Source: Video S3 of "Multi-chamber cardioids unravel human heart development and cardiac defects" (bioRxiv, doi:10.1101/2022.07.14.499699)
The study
The authors differentiate human pluripotent stem cells into cardioids, self-organising heart organoids resembling different compartments of the embryonic heart. They join cardioids of different types early in differentiation so that they develop together, and study how the compartments interact.

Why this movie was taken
It examines calcium signalling in one joined cardioid made of atrial, left ventricular (LV) and right ventricular (RV) parts, at day 9.5 of differentiation. For such three-part fusions, early cardioids were placed in a mold in a line in the order atrial, LV, RV, at day 3.5. The calcium reporter line is WTC (human iPS cells) carrying GCaMP6f, which is brighter when calcium rises. Widefield fluorescence, shown in greyscale, single panel, recorded at 50 frames per second. No clock, scale bar or labels are seen in the first and last frames, and the text does not say which end of the structure is atrial or RV, or whether playback is at real speed.

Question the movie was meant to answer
Where do calcium signals arise in the joined structure, and do they pass between its parts, and if so in what direction?

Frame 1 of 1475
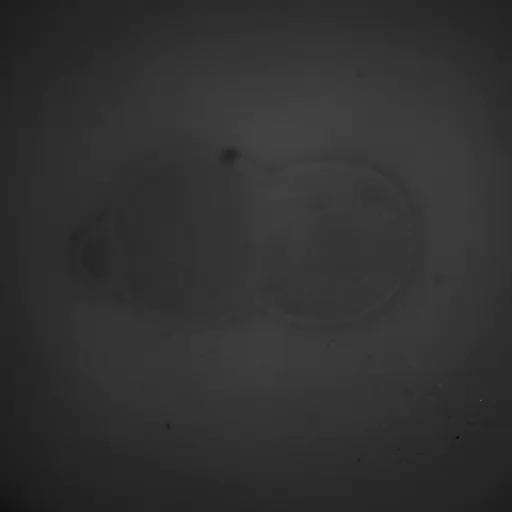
The cardioid is a line of three heart-like tissues, atrial, LV and RV, joined at day 3.5 and now, at day 9.5, grown together. In cardiomyocytes generally, an action potential opens L-type calcium channels, the entering calcium triggers release from the sarcoplasmic reticulum through ryanodine receptors, and SERCA and the sodium-calcium exchanger then clear it. Gap junctions carry the depolarisation from cell to cell, so one spontaneously firing region can pace the rest. In the embryonic heart, the inflow/atrial side normally leads. GCaMP6f reports the calcium rise that follows excitation, so the order in which the parts brighten will show where beats start and whether they cross the junctions.

At this moment the tissue appears to be between beats: GCaMP6f is near baseline throughout, no brighter than its surroundings, with no active region or wavefront. Calcium is therefore probably at its resting level, although a single frame cannot exclude weak activity. The cardioid's outline shows a small cap at one end, a broad, dark middle body and a rounded lobe with a distinct rim, probably a wall around a cavity, at the other. If these are the three parts, the middle body should be LV, but shape alone cannot tell which end is atrial.

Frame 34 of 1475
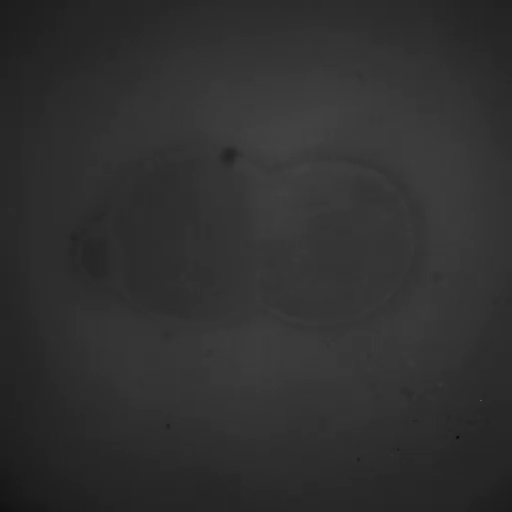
The cardioid stays in its resting phase: none of its parts fires over these 33 frames, about 0.66 s if every movie frame is one camera frame at 50 per second. GCaMP6f remains at baseline in the small cap, the middle body and the rounded lobe, with no spot brightening first and no front crossing the junctions; the faint shifts in texture are no larger than compression flicker. The outline and the notch between the two large lobes also hold still, so there is no sign of contraction.

In cardiomyocytes at this stage, a calcium transient usually lasts several hundred milliseconds, so a strong, tissue-wide beat would be hard to miss here. The quiet supports the earlier reading of a pause between beats. Underneath, SERCA and the sodium-calcium exchanger are probably holding cytosolic calcium low while any pacemaker cells drift slowly toward threshold, a voltage change GCaMP6f would not report. Where beats start is still open.

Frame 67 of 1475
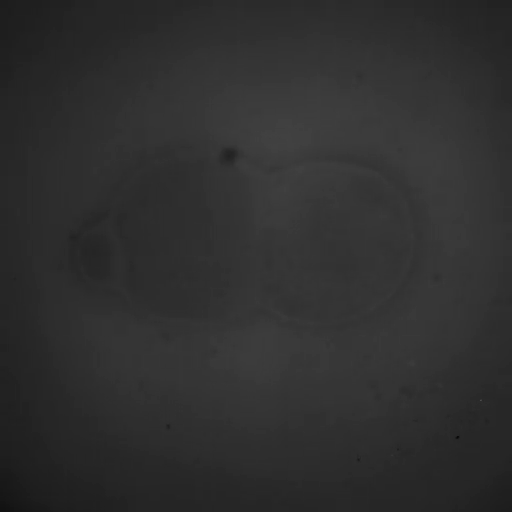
The cardioid is still at rest: none of its three parts fires in this interval, which extends the quiet to about 1.3 s from the start if each movie frame is one camera frame. GCaMP6f stays near baseline in the cap, the middle body and the rounded lobe, with no rise in any of them and no front crossing a junction. The border between cap and middle body looks slightly crisper, but the cap's interior does not brighten, so this is more likely compression than a local calcium signal. The outline and the notch also hold still, giving no sign of a contraction.

A pause this long means that any pacemaker here is firing more slowly than about once per 1.3 s, or irregularly, which is plausible for young human cardiomyocytes. Pacemaker cells may still be depolarising below threshold. Weak or out-of-focus activity could be missed, and the origin of the beat remains unknown.

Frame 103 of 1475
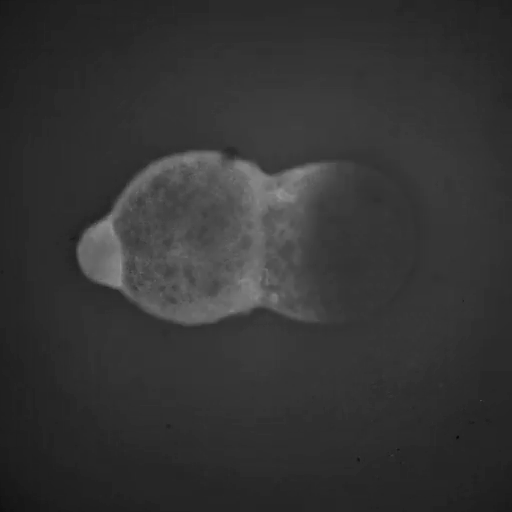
The cardioid fires its first beat of the movie: excitation starts in the small cap and passes through the middle body into the rounded lobe, so both junctions conduct. GCaMP6f is still at baseline at frame 91. At frame 94 only the cap has risen, and within it the side next to the middle body, toward one flank, leads while its outer tip is still dark. By frame 97 the cap is bright throughout and the adjoining wall of the middle body is starting to rise. By frame 103 the middle body is lit throughout, and a front stands partway across the lobe, whose far side is still at rest.

Crossing most of a chamber in about six frames (0.12 s if each movie frame is one camera frame) is too fast for diffusing calcium. The front most likely marks an action potential spreading through gap junctions, with each cell then releasing its own calcium. The leading site probably lies near the pacemaker cells, although one deeper in the cap or at its border would look similar. The cap is therefore probably the atrial part, with LV in the middle and RV at the far end, which fits the order of assembly. In paired chick embryonic heart fragments, the atrial piece paced the ventricular one in every synchronised pair [PMC7552607]. The movie does not label the parts. No clear contraction is visible yet.

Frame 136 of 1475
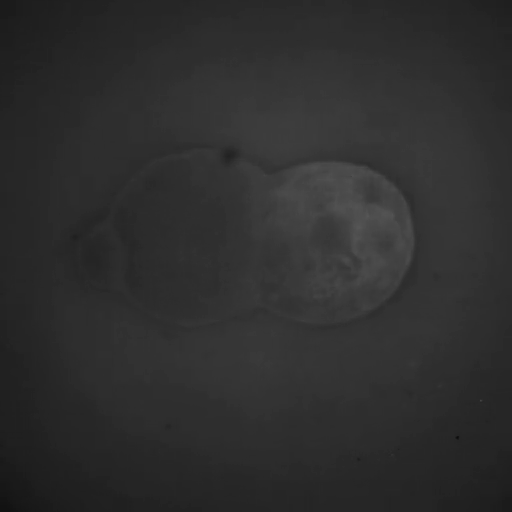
The beat runs to completion in one direction, and calcium then falls in the order it rose: cap, middle body, lobe. The front has reached the lobe's far wall by frame 109, and GCaMP6f in the lobe is strongest around frames 112–118, while the cap is already fading. The cap and middle body are near baseline by frame 127; the lobe, last to fire, still glows faintly now, mostly away from the junction. Nothing re-enters the recovered parts.

Each region's calcium probably falls as SERCA and the sodium-calcium exchanger clear it. The cap's signal lasts about 0.6 s and the lobe's about 0.7 s; at half height the local widths are about 0.28 s in the cap, 0.31 s in the middle body and 0.36 s in the lobe. That is consistent with the shorter action potentials of human iPSC-derived atrial cells [PMC13105401] but not proof of identity. The lobe's greater brightness could reflect more cardiomyocytes or reporter rather than more calcium. Its dim patches suggest several hollows or non-muscle regions, rather than the single cavity proposed earlier. An internal fold in the lobe changes shape as calcium falls, probably through contraction and relaxation, but the outline shifts by only about 1–2%.

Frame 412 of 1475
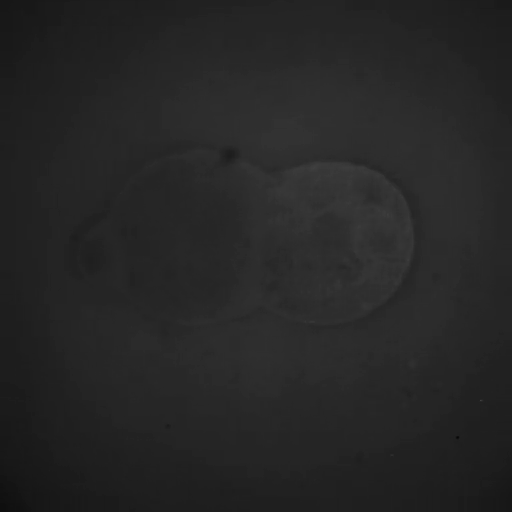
The cardioid keeps a slow rhythm, about 135 frames per cycle (roughly 2.7 s, or 22 beats per minute, if each movie frame is one camera frame). Two full beats pass here, and both begin in the cap: at frame 229 and again at frame 364 GCaMP6f has risen there alone, on the side next to the middle body, while the middle body and lobe are still at rest. All three parts are at baseline from about frame 294 to 361, so the opening quiet was probably an ordinary pause.

The second of these beats excites every part by about frame 379. By 395 calcium has largely fallen in the cap and middle body but stays high in the lobe, which retains a trace at 412. This repeats both the firing order and the recovery order of the first beat, so the cap's lead was not a single chance event.

One dominant pacemaker, probably in the cap, likely drives the rest through gap junctions. No part fires separately in the pauses. The lobe's slower recovery could reflect longer action potentials, slower calcium clearance or later activation.

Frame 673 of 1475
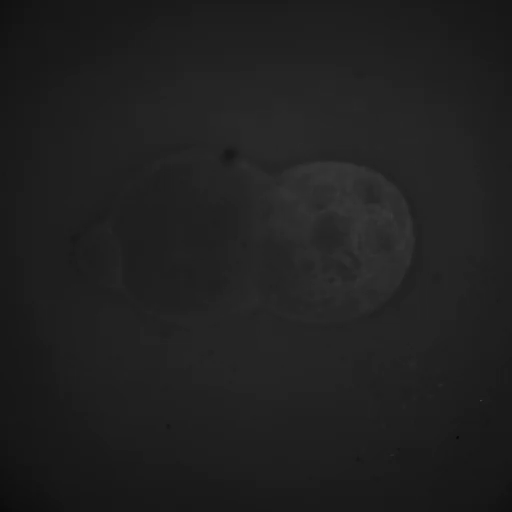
The cardioid fires two more beats, both conducted from cap through middle body to lobe without a visible block. At frame 496 GCaMP6f is high in the cap and only beginning along the adjoining wall of the middle body; at 625 the next beat appears as a small patch in the cap, on the same side next to the middle body. At 639 calcium is high in the cap, middle body and near part of the lobe, while the lobe's far side is still dimmer. By 656 the cap and middle body have nearly recovered, and the lobe's far half has become relatively brighter than the tissue beside the junction. That reversal argues for a travelling front rather than unequal reporter content.

Beats keep starting from the same place, which points to one stable pacemaker region rather than competing ones. The last two cycles take about 131 frames (2.6 s), slightly faster than the first ones. No part fires on its own in the rest from 555 to 622. The lobe again recovers last, retaining a trace of signal at 673, so the regional difference is reproducible, though its cause remains open.

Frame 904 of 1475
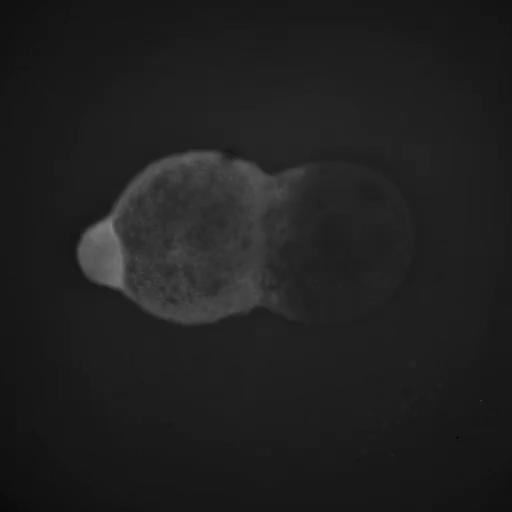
The cardioid fires one complete beat and begins the next, and both take the same route from cap through middle body into the lobe. GCaMP6f rises in the cap first each time, at frames 760 and 898, while the other two parts are at rest or nearly so. At frame 769 it is high in the cap and middle body, while the front has entered only the lobe's near side. By 786 the lobe is bright throughout and the cap and middle body are recovering. Frame 904 catches the next wave just inside the lobe, slightly less advanced.

The period is now about 137 frames (2.7 s if each movie frame is one camera frame), close to that of the earlier beats. The far lobe is at rest when the wave arrives, and no part fires separately in the pause from 820 to 887, so the lobe appears to be driven rather than pacing itself.

The front enters across most of the lobe's width, roughly parallel to the junction. Cardiomyocytes are therefore probably coupled along much of this boundary, not through one narrow bridge.

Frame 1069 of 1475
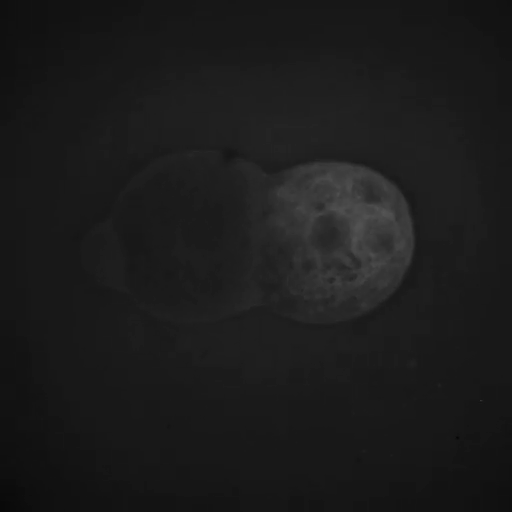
The cardioid completes one beat, rests and fires the next along the same route, so both junctions still conduct. GCaMP6f has fallen almost to baseline in the cap and middle body by frame 931 while the lobe is still bright, and only a trace remains there at 959. No part fires separately in the pause to about 1027. At 1041 the next front is about halfway across the lobe, further than at 904; the period is about 134 frames (2.7 s if each movie frame is one camera frame).

This beat again starts in the cap. A patch beside the middle body brightens first at 1030, and at 1033 the cap is lit with only the nearest wall of the middle body following. The cap is already fading at 1042 while the middle body is near its peak, as expected if the cap fired earlier.

The front at 1041 is curved, reaching further along the lobe's outer walls than through its centre. Excitation probably travels more readily in a muscular wall around the hollows, although widefield projection could exaggerate this.

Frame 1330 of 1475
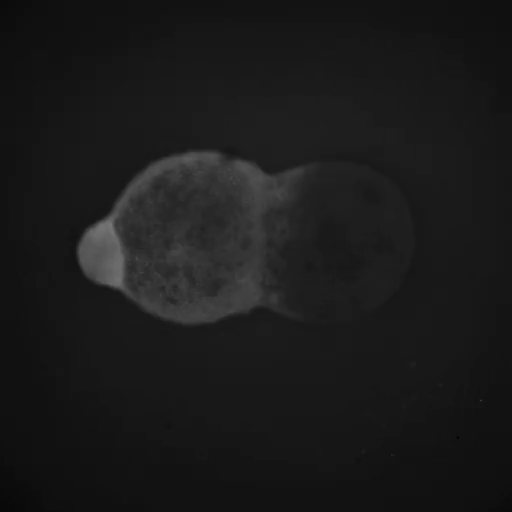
The cardioid's pacing slows while its conduction route stays the same. Two beats start in this interval, at about frames 1174 and 1322, and in both GCaMP6f rises first in the cap beside the middle body. The cycle lengthens to about 144 frames and then 148 (2.9 and 3.0 s if each movie frame is one camera frame): calcium is still at baseline everywhere at 1313, when the earlier rhythm would have had excitation under way. The steady rhythm described earlier therefore does not hold to this point.

The pacemaker cells probably depolarise more slowly toward threshold, through normal variability, cooling or light exposure; the movie cannot say which. The lobe stays silent through the longer pause from 1246 to 1321, so any pacemaker of its own must be slower still.

At 1324 the cap is lit almost alone. At 1330 it is brightest, the middle body is lit and the front has just entered the lobe, again supporting the cap as origin. The front reaches further along both outer edges of the lobe than through its centre, so the curvature seen at 1041 recurs and fits conduction along a muscular wall.

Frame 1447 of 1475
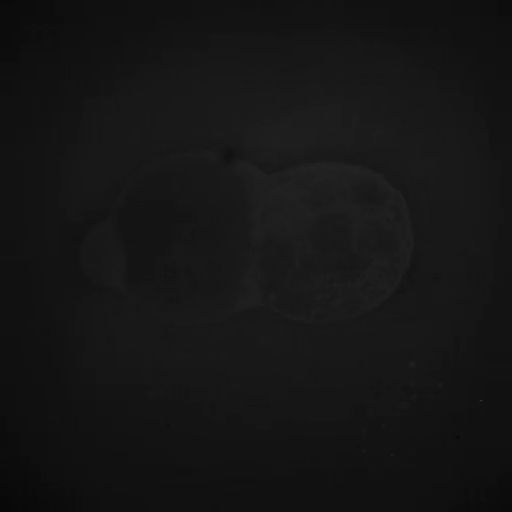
The cardioid completes the beat that had just entered the lobe, then rests without any part firing on its own. By frame 1349 GCaMP6f is high across most of the lobe, while the cap, middle body and the strip of lobe beside the junction have dimmed. Calcium therefore falls in the order the wave arrived. Only a trace remains in the lobe at 1369, and all parts are near baseline from 1389 to 1447.

From wave entry to near-recovery takes the lobe about 0.8 s at real speed, much as in the first beat. The recent slowing has therefore probably lengthened the rest between beats, pointing to the pacemaker's approach to threshold rather than slower conduction or calcium clearance. The present pause cannot test whether it persists, since even the earlier 134-frame rhythm would barely be due.

At its peak, active tissue forms a network around several rounded, dim areas, supporting multiple hollows in the lobe, although non-muscle patches remain possible.

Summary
The cardioid works as one electrically coupled tissue: a slow pacemaker, probably in the small cap, starts each beat, and excitation spreads through the middle body into the rounded lobe. Most likely, action potentials cross gap junctions and each cardiomyocyte then releases its own calcium, which GCaMP6f reports. SERCA and the sodium-calcium exchanger probably clear it.

The tissue rests until about frame 91, then fires ten beats. The cap reaches half of its rise near frames 96, 231, 366, 497, 628, 763, 899, 1033, 1178 and 1325. The first seven intervals are 131–137 frames (about 2.7 s if each movie frame is one camera frame); the next two are 144 and 148 (2.9–3.0 s), and no eleventh beat has begun by the end, 149 frames after the tenth. Calcium falls in firing order, cap and middle body first, lobe last, and each transient lasts well under a second. The field dims by more than half, including outside the tissue, but the rise above baseline falls by less than a tenth, so the beats show no sign of weakening. The lobe's inner folds reshape at the same phase of different beats, so it probably contracts; the outline shifts by only 1–2%, too little to judge strength.

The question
The movie answers this well for site and direction, less so for chamber identity. Signals pass between all three parts in one direction: cap, middle body, lobe. In every one of the ten beats the cap rises first, at the same place beside the middle body; the middle body follows about 0.08 s later and the lobe about 0.13 s after that. The whole crossing takes about 0.29 s, with no hold longer than about 0.04 s at either border. No reverse wave or independent beat was seen. Widefield imaging cannot say whether the first cells lie deep in the cap or right at its border. The parts are unlabelled. Cap as atrial, middle as LV and lobe as RV fits the assembly order, and in joined chick heart fragments the atrial piece paced the ventricular one in all 23 synchronised pairs [PMC7552607], but this remains inference.

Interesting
1. The rhythm lengthens by about 10% over the last beats and has not recovered when the movie ends, while conduction times and transient widths stay the same. Slower pacemaker depolarisation is likely; three long intervals cannot show a lasting change. Longer recordings with controlled temperature and varied light dose would test cooling and phototoxicity.

2. The lobe holds calcium longer than the cap, beyond its later start: about 0.36 s at half height against 0.28 s, with the middle body between at 0.31 s. The ranking repeats in all ten beats, so I am confident of it; its cause is unknown. Human iPSC-derived atrial cells have shorter action potentials than ventricular ones [PMC13105401], and slower SERCA clearance in the lobe could also contribute. So could overlap of depths firing at different times in a thick lobe. GCaMP6f's own decay lengthens the measured signal [PMC5138832]. Simultaneous voltage and calcium imaging, separate pacing of each part, and chamber-marker staining would help.

3. The front runs ahead along the lobe's outer edges and lags in its centre by one to two frames (0.02–0.04 s) over much of the lobe. Conduction may follow a muscular wall around hollows. I am confident of the curve, less of the cause, because widefield imaging merges depths. Light-sheet calcium imaging, then staining for connexins and cardiomyocytes, would test it.

